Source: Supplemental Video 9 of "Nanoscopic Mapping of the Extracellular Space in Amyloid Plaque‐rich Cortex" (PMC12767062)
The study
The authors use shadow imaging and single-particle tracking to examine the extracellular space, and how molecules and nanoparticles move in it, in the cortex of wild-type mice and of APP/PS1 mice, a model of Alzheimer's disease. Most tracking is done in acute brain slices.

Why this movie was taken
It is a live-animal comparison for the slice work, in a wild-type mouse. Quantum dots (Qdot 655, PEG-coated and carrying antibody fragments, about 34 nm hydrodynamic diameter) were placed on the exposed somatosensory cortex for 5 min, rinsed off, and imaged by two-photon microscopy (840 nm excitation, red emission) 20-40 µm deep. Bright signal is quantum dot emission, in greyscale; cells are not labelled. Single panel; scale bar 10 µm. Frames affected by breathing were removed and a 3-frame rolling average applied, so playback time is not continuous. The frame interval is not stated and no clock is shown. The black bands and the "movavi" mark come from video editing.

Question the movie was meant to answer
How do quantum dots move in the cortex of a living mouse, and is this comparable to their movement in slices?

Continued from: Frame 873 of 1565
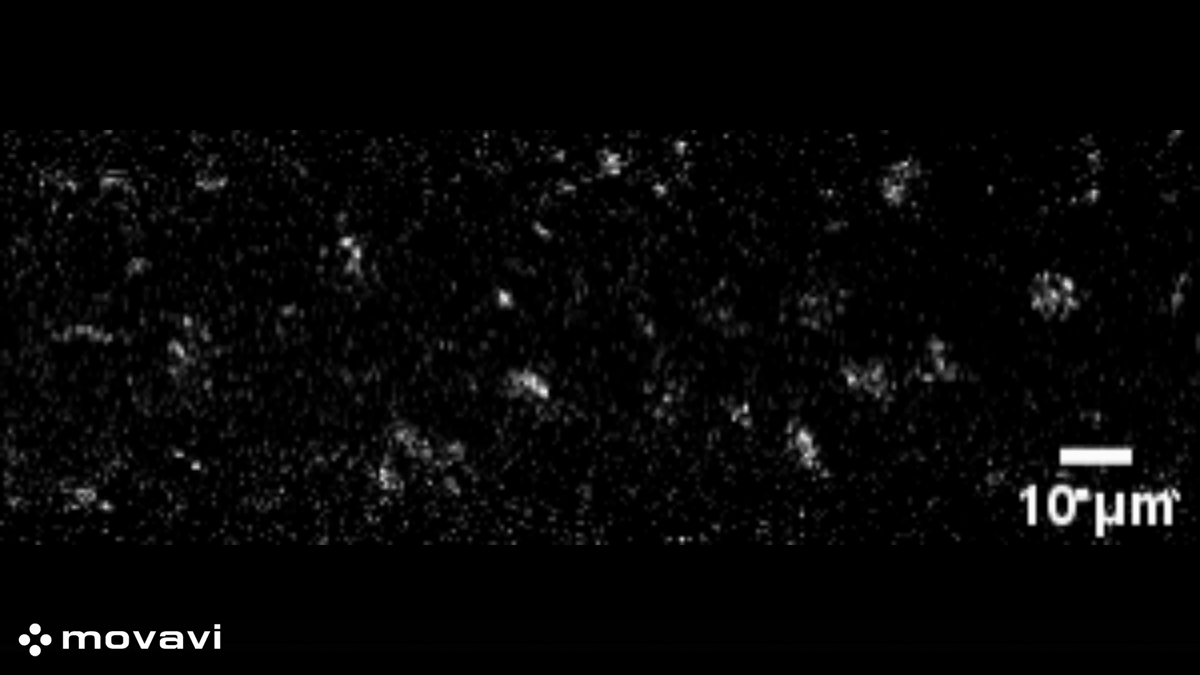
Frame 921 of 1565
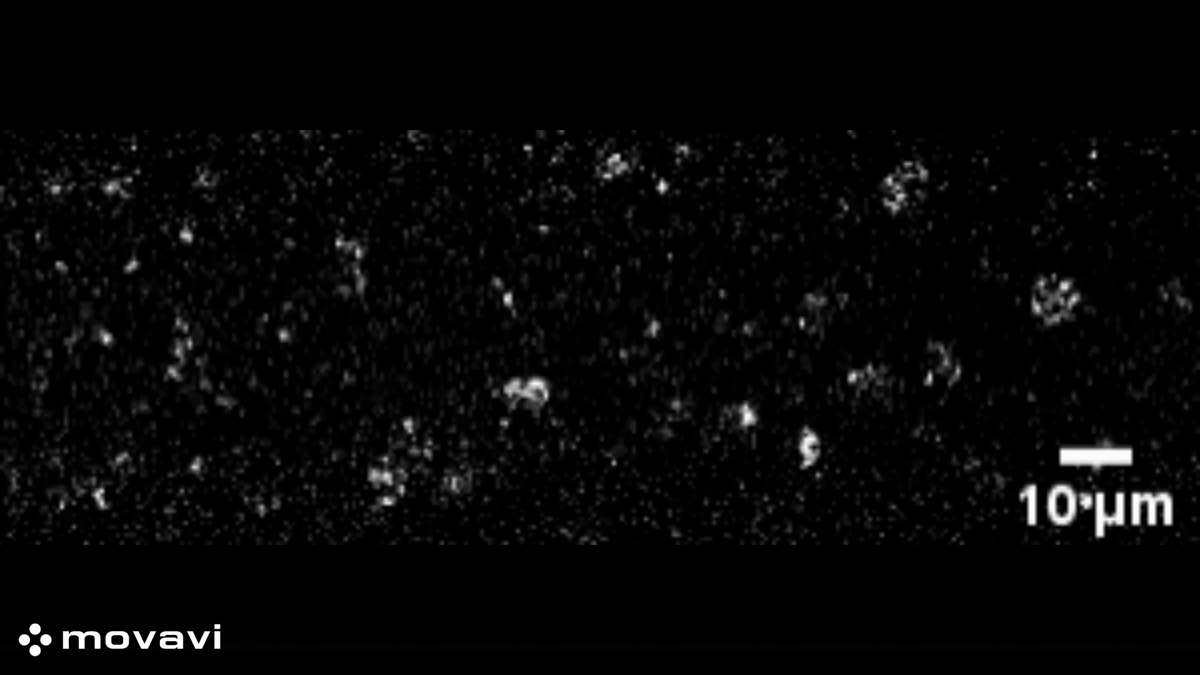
The quantum dots stay held at their sites as the cortex settles back from the breath that ended the last interval. The shared diagonal stretching is gone almost at once: the lower cluster separates again into distinct clumps, its left one briefly a ring about 5 µm wide, and the central patch regains a bar that ends as two joined arches. Near the end another breath passes, dimming the top-edge patches for about three views, and dim spots on the left then sharpen together, as expected if a slightly different depth comes into focus.

The left-edge line persists partway through, then gives way to one compact spot near its inner end. A held dot that stays while its neighbours along the line leave focus fits this, but a dot that roamed a narrow extracellular channel and then stopped is not excluded.

The tight spot above the central patch stays put while a faint companion about 2-3 µm away comes and goes. Both are visible together, so a second dot, blinking or near the focal edge, is likelier than the first one hopping.

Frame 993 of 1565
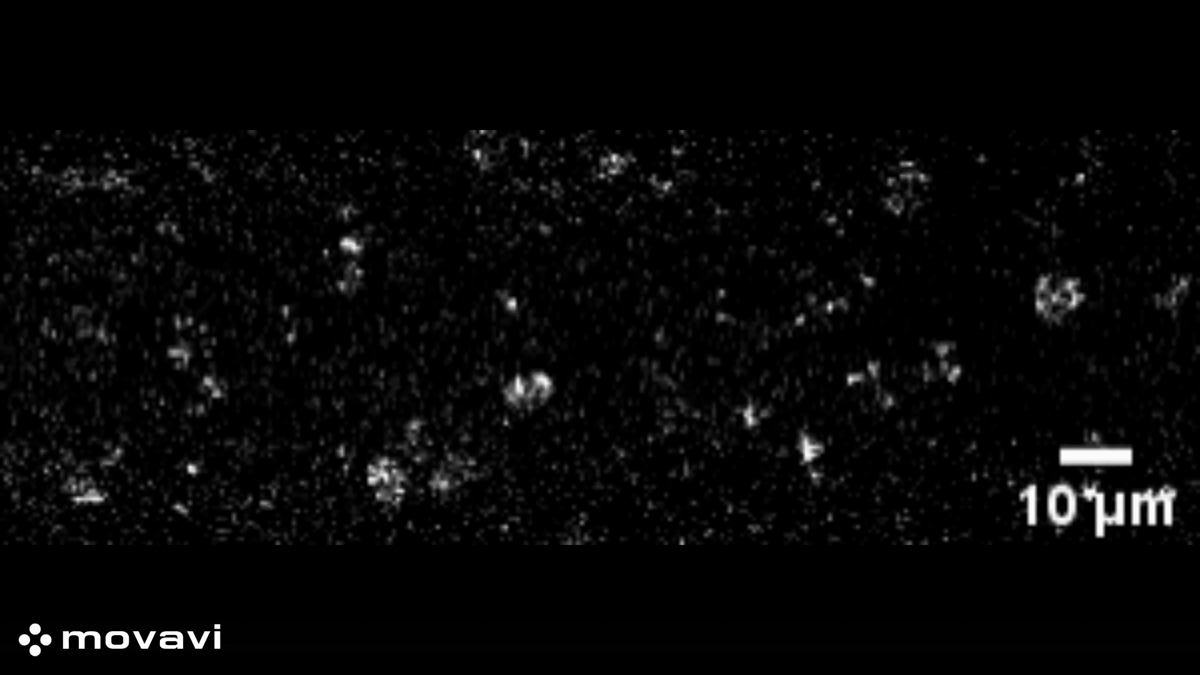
The quantum dots remain held, and breathing disturbs the field only briefly in this interval, about a quarter to a third of the way through and at the end, so slower local changes stand out more. Left of the central patch and above it, a broken chain about 8 µm long dims, then gives way over several views to a bright compact spot with a fainter tail below. The change lasts far longer than a breath, and the tight spot just above the central patch stays in place meanwhile, so bulk sideways motion is an unlikely cause. Two dots at different depths, with one coming into focus as the tissue drifts slowly, could explain this; a dot settling at one end of a confined pocket is also possible.

The top-edge and top-right patches dim together late, when the second breath passes, so this is no local loss. The far-right patch stays about 6-7 µm wide and the central patch fills from paired arches into a broader dome.

Above the right-hand patches, small spots form an oblique row about 10 µm long at the end. No dot is seen travelling along it, so it may be separate held dots rather than an extracellular path.

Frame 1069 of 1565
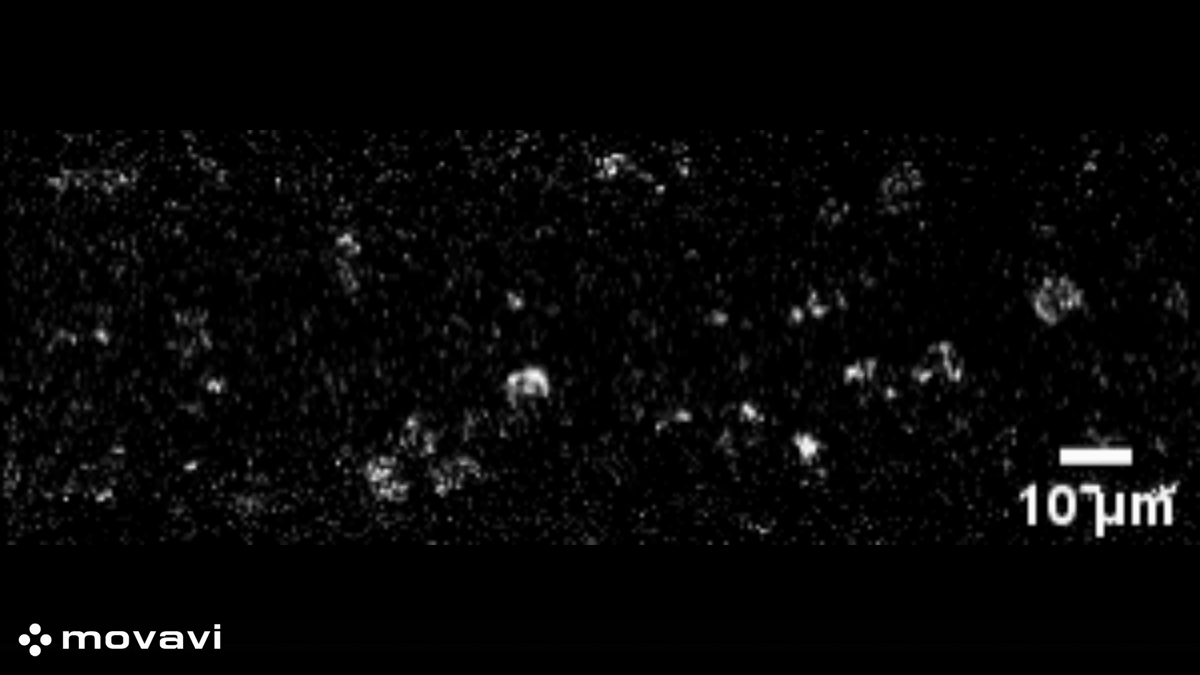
The quantum dots remain held at their sites in the cortex, with no visible exchange between them. Midway, the top-edge and top-right patches, the far-right patch and the oblique row dim together for about three views, then regain much of their pattern, while the bright spot to the central patch's lower right stays strong. This is another breath, again one cycle after the last; it disturbs the upper scan lines far more than the lower ones, which explains why only part of the field dims.

The lower cluster's clumps change separately: its upper one sharpens into a compact spot, gains a fainter neighbour and dims again, while its right one fluctuates between a streak and diffuse speckle. Dots at different depths, blinking or simple photon noise could do this without leaving their site.

The bright spot in the upper-left chain fades back toward a dim chain, which weakens my suggestion that a dot had settled at one end of a pocket. In the oblique row, spots dim and return near their old places before the outer end is lost from view, which favours separate held dots over a shared path. The tight spot above the central patch still stays within about 1 µm.

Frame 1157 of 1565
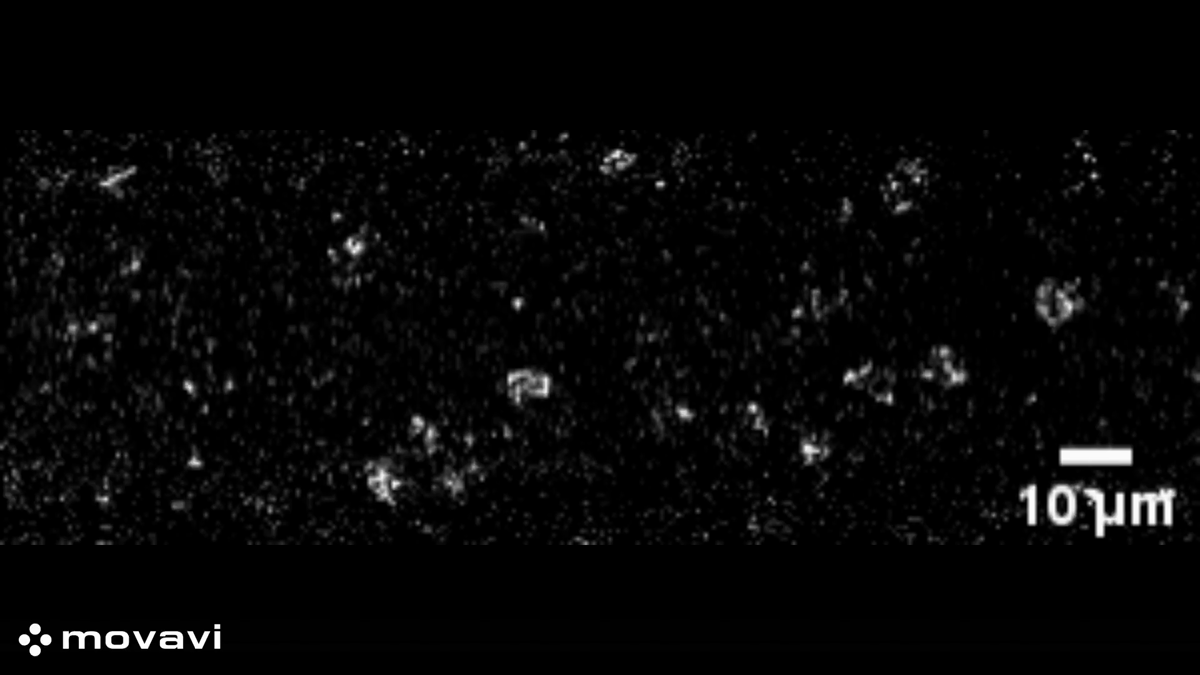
Most quantum dots remain held in the cortex, but one small site left of the central patch changes gradually. A single compact spot, at first barely two-lobed, resolves into two that separate from about 1.5 to 5-6 µm over roughly 50 frames. A compact spot about 10 µm below stays within roughly half a micrometre, so sideways tissue motion cannot explain it, and the change is much slower than a breath. Two dots diffusing apart through local extracellular space would fit. But the pair opens almost evenly about the original position, so the focal plane could instead be drifting slowly along two held rows of dots that diverge with depth; the triangular patch on the right keeps three such separate points. The next frames could show whether the pair keeps separating.

Near the left edge, the line returns midway and breaks into dim spots. That recurrence favours held dots changing depth over my alternative of a dot that roamed a channel and stopped. The large patches keep their places, though the bright site to the central patch's lower right weakens and the central patch becomes a hollow outline.

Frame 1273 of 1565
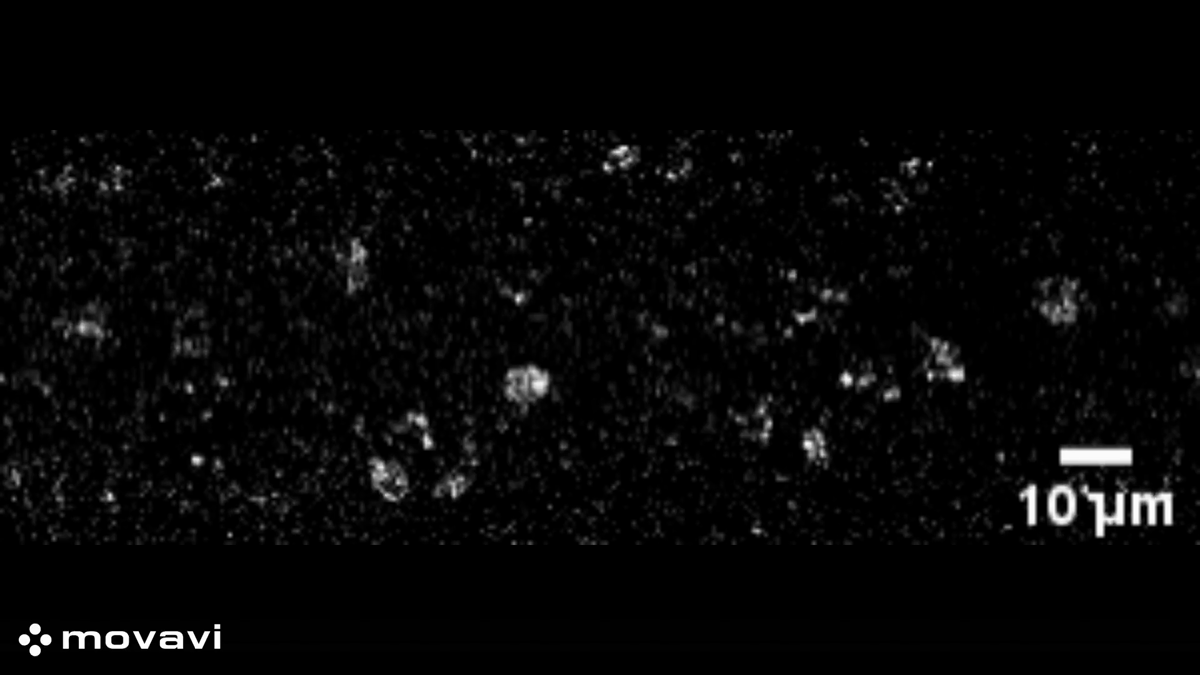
Most quantum dots remain held in the cortex, and the small pair left of the central patch neither closes nor separates freely. Its spacing reaches about 7 µm, the pair dims, and it ends near 5 µm apart. Two dots diffusing freely would probably have continued to separate, so held dots that wobble or shift slightly in depth fit better. The compact spot below stays put. Just above the pair, a hazy ring about 5 µm wide stands out; averaged views show emission at this place since well before this interval, so it is a held site coming into clearer view and no arrival.

The central patch fills from a hollow outline into a round mass, while the lower cluster's left clump looks like an oval ring. Breaths still dim the top-edge and top-right patches for about three views, including at the end, but these slower changes of shape outlast them and fit slow drift in depth. Spots in the oblique row regroup within the same stretch, again favouring separate held dots. One compact spot well right of the central patch fades early and does not return; blinking, defocus or diffusion away could explain it.

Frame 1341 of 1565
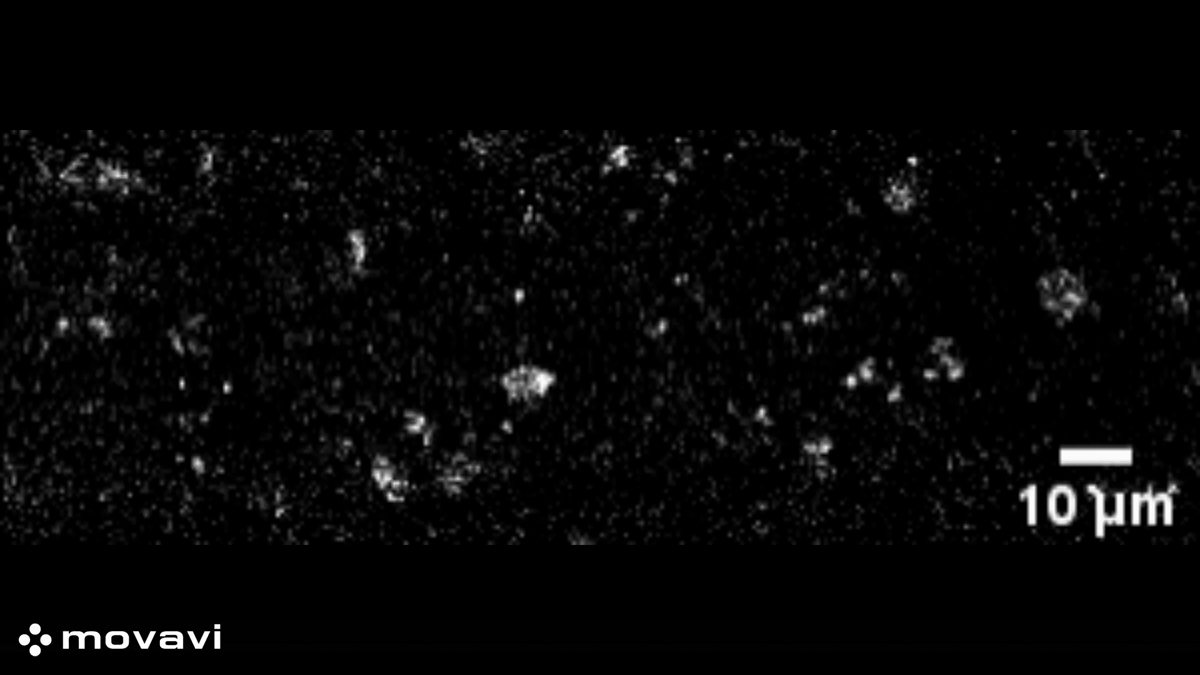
The quantum dots remain held at their sites in the cortex, and several large patches change form in place without exchanging dots. The far-right patch opens into a clear ring about 6-7 µm wide, then partly fills again. The central patch also hollows midway before flattening into a mass brighter at one end. The far-right outline is studded with small bright points and keeps its width, so dots held at different places and depths around one structure fit better than dots roaming separate pockets of extracellular space; the few photons per view also make the pattern flicker. Between these two patches, the triangular patch keeps its three small clumps without any spot leaving it.

The small pair left of the central patch is sharper and again about 6-7 µm apart, so its spacing has widened from the 5 µm at the end of the last interval. Both members stay visible for most of the interval and hold that spacing, so this is better read as two held dots than as slow separation through extracellular space. The reference spot below stays put but turns dim and elongated at the end. The tight spot above the central patch stays within about 1 µm.

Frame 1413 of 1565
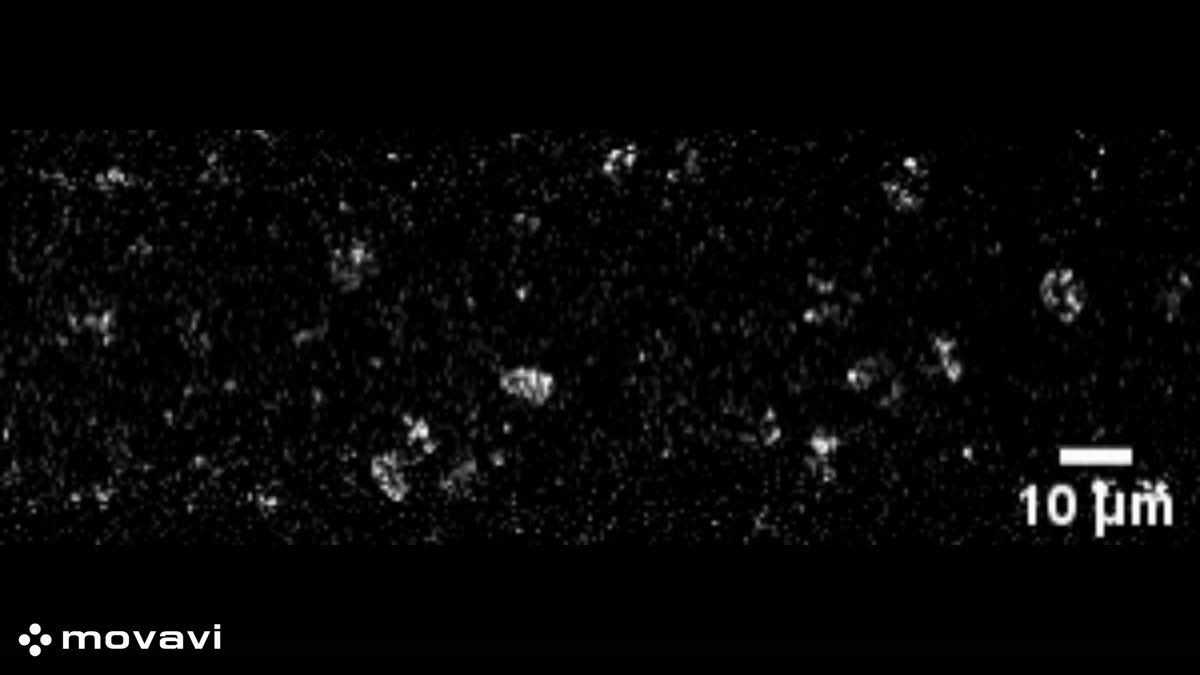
The quantum dots remain held at their sites in the living cortex, and several sites broaden in place without sending dots into the surrounding neuropil. The top-edge patch gathers into a bright compact spot midway, then opens into a ring about 5 µm wide. The upper-left bar widens gradually into a dim patch, and two spots near the left edge give way to a hazy one. That compact and ring-like forms alternate at one site fits a group of dots changing depth better than dots moving through extracellular space, although dots clustered on or inside an unlabelled cell remain possible. The tight spot above the central patch stays compact.

The small pair left of the central patch stays about 6 µm apart, its left member dimming toward the end. So steady a spacing supports two held dots. In the last few views a compact spot appears in the lower right without a traceable path, so an arrival cannot be told from blinking or refocusing.

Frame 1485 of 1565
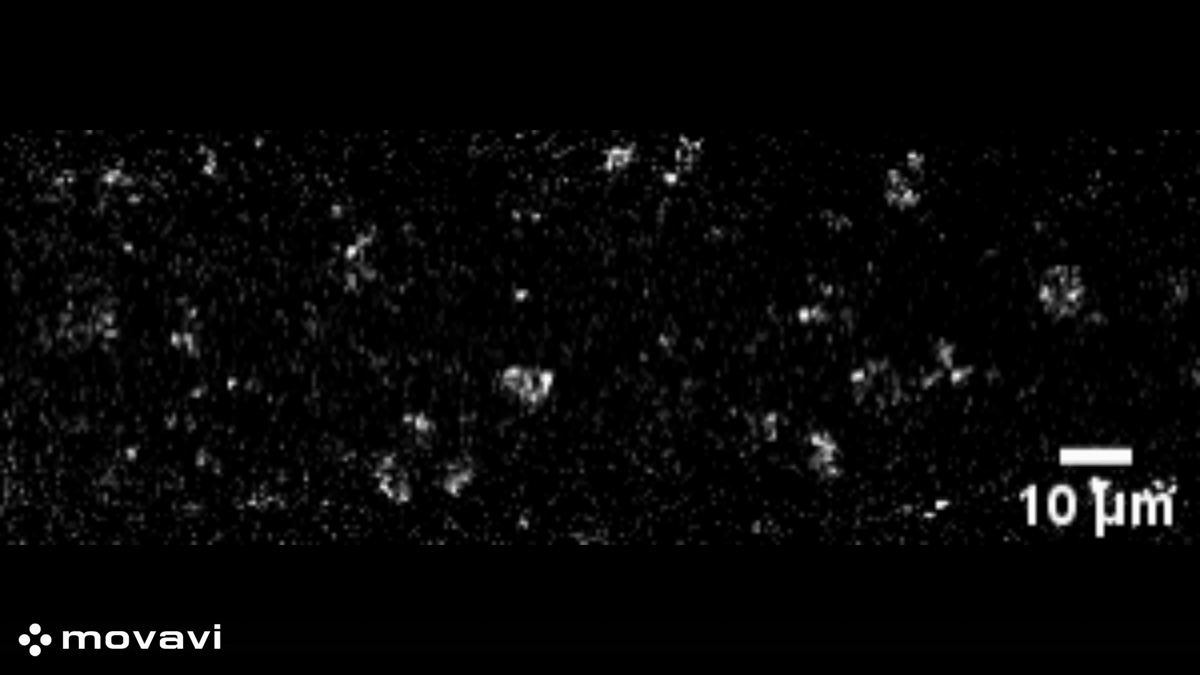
One quantum dot now probably moves through the extracellular space while most remain held. The compact lower-right spot, which I could not distinguish from blinking or refocusing when it appeared, can be followed in every view and ends about 8-9 µm from where it began. It first shifts right, then turns back and wanders down and left in irregular steps. It dims partway and sometimes shows as two fragments, as expected when a 3-frame average mixes successive positions of one moving dot. Nearby patches keep their places, so sideways tissue motion is unlikely. The unbroken track makes separate dots appearing in turn unlikely too. Bulk flow, a fluid-filled space around a vessel or carriage by an unlabelled cell remain possible, and without a clock no diffusion rate follows.

The held sites still change locally. The lower cluster's right clump spreads into a haze, and a hazy group appears right of the central patch, for only a few views early on when a breath passes; both then return to their usual form. The upper-left patch narrows back toward a streak and the far-right ring partly fills. The tight spot above the central patch stays within about 1 µm, so mobile and confined dots probably coexist here.

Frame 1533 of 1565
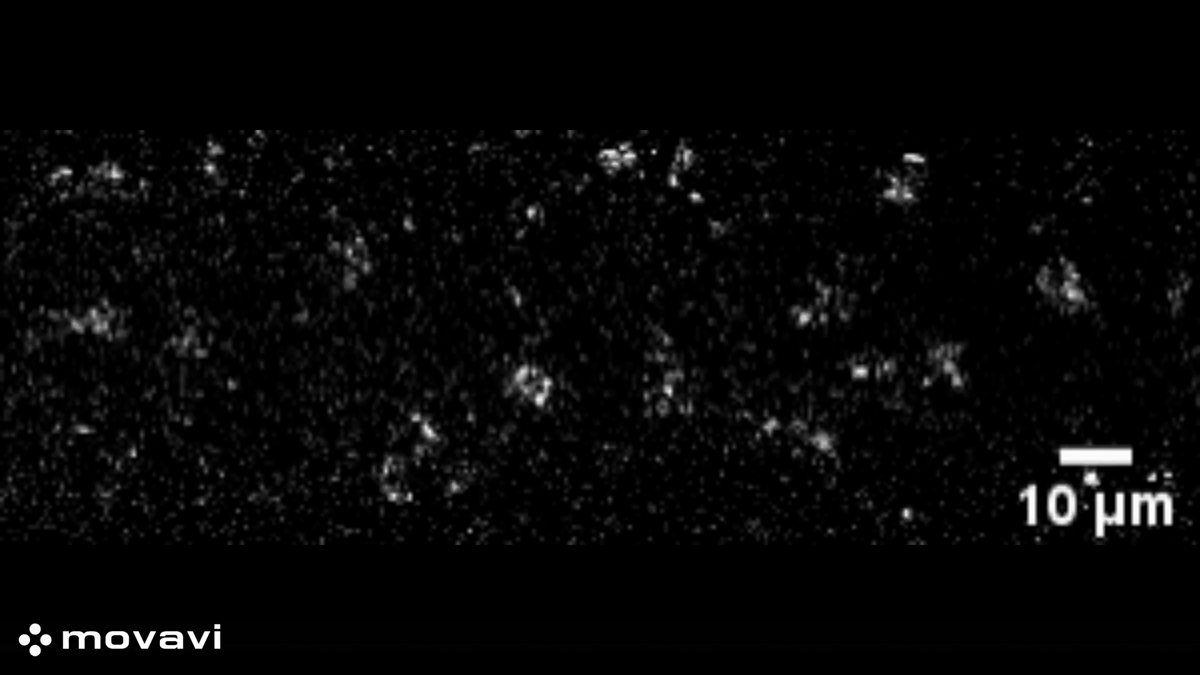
The mobile quantum dot in the lower right keeps moving, probably through extracellular space. Its spot is found in every view and shifts about 5 µm leftward in small, irregular steps, while neighbouring patches stay put. Since the dot appeared, its mean squared displacement has grown roughly in proportion to elapsed frames, which suggests diffusion with no sign of confinement. Whether it is hindered cannot be judged without a clock, and bulk flow along a channel could look similar over so short a path.

Right of the central patch, a compact spot brightens again where one faded around frame 1200, and holds its place for several views, so a held dot returning to focus fits better than an arrival. At the very end a hazy group about 8 µm wide appears around it. This is the start of a breath: the same haze appeared with an earlier breath around frame 1425, and at the same time the tight spot above the central patch dims and elongates, the central patch narrows into a ring and the lower cluster's right clump fades. No local release of dots is needed. Most held sites persist, so confined and mobile dots still appear to coexist in this cortex.

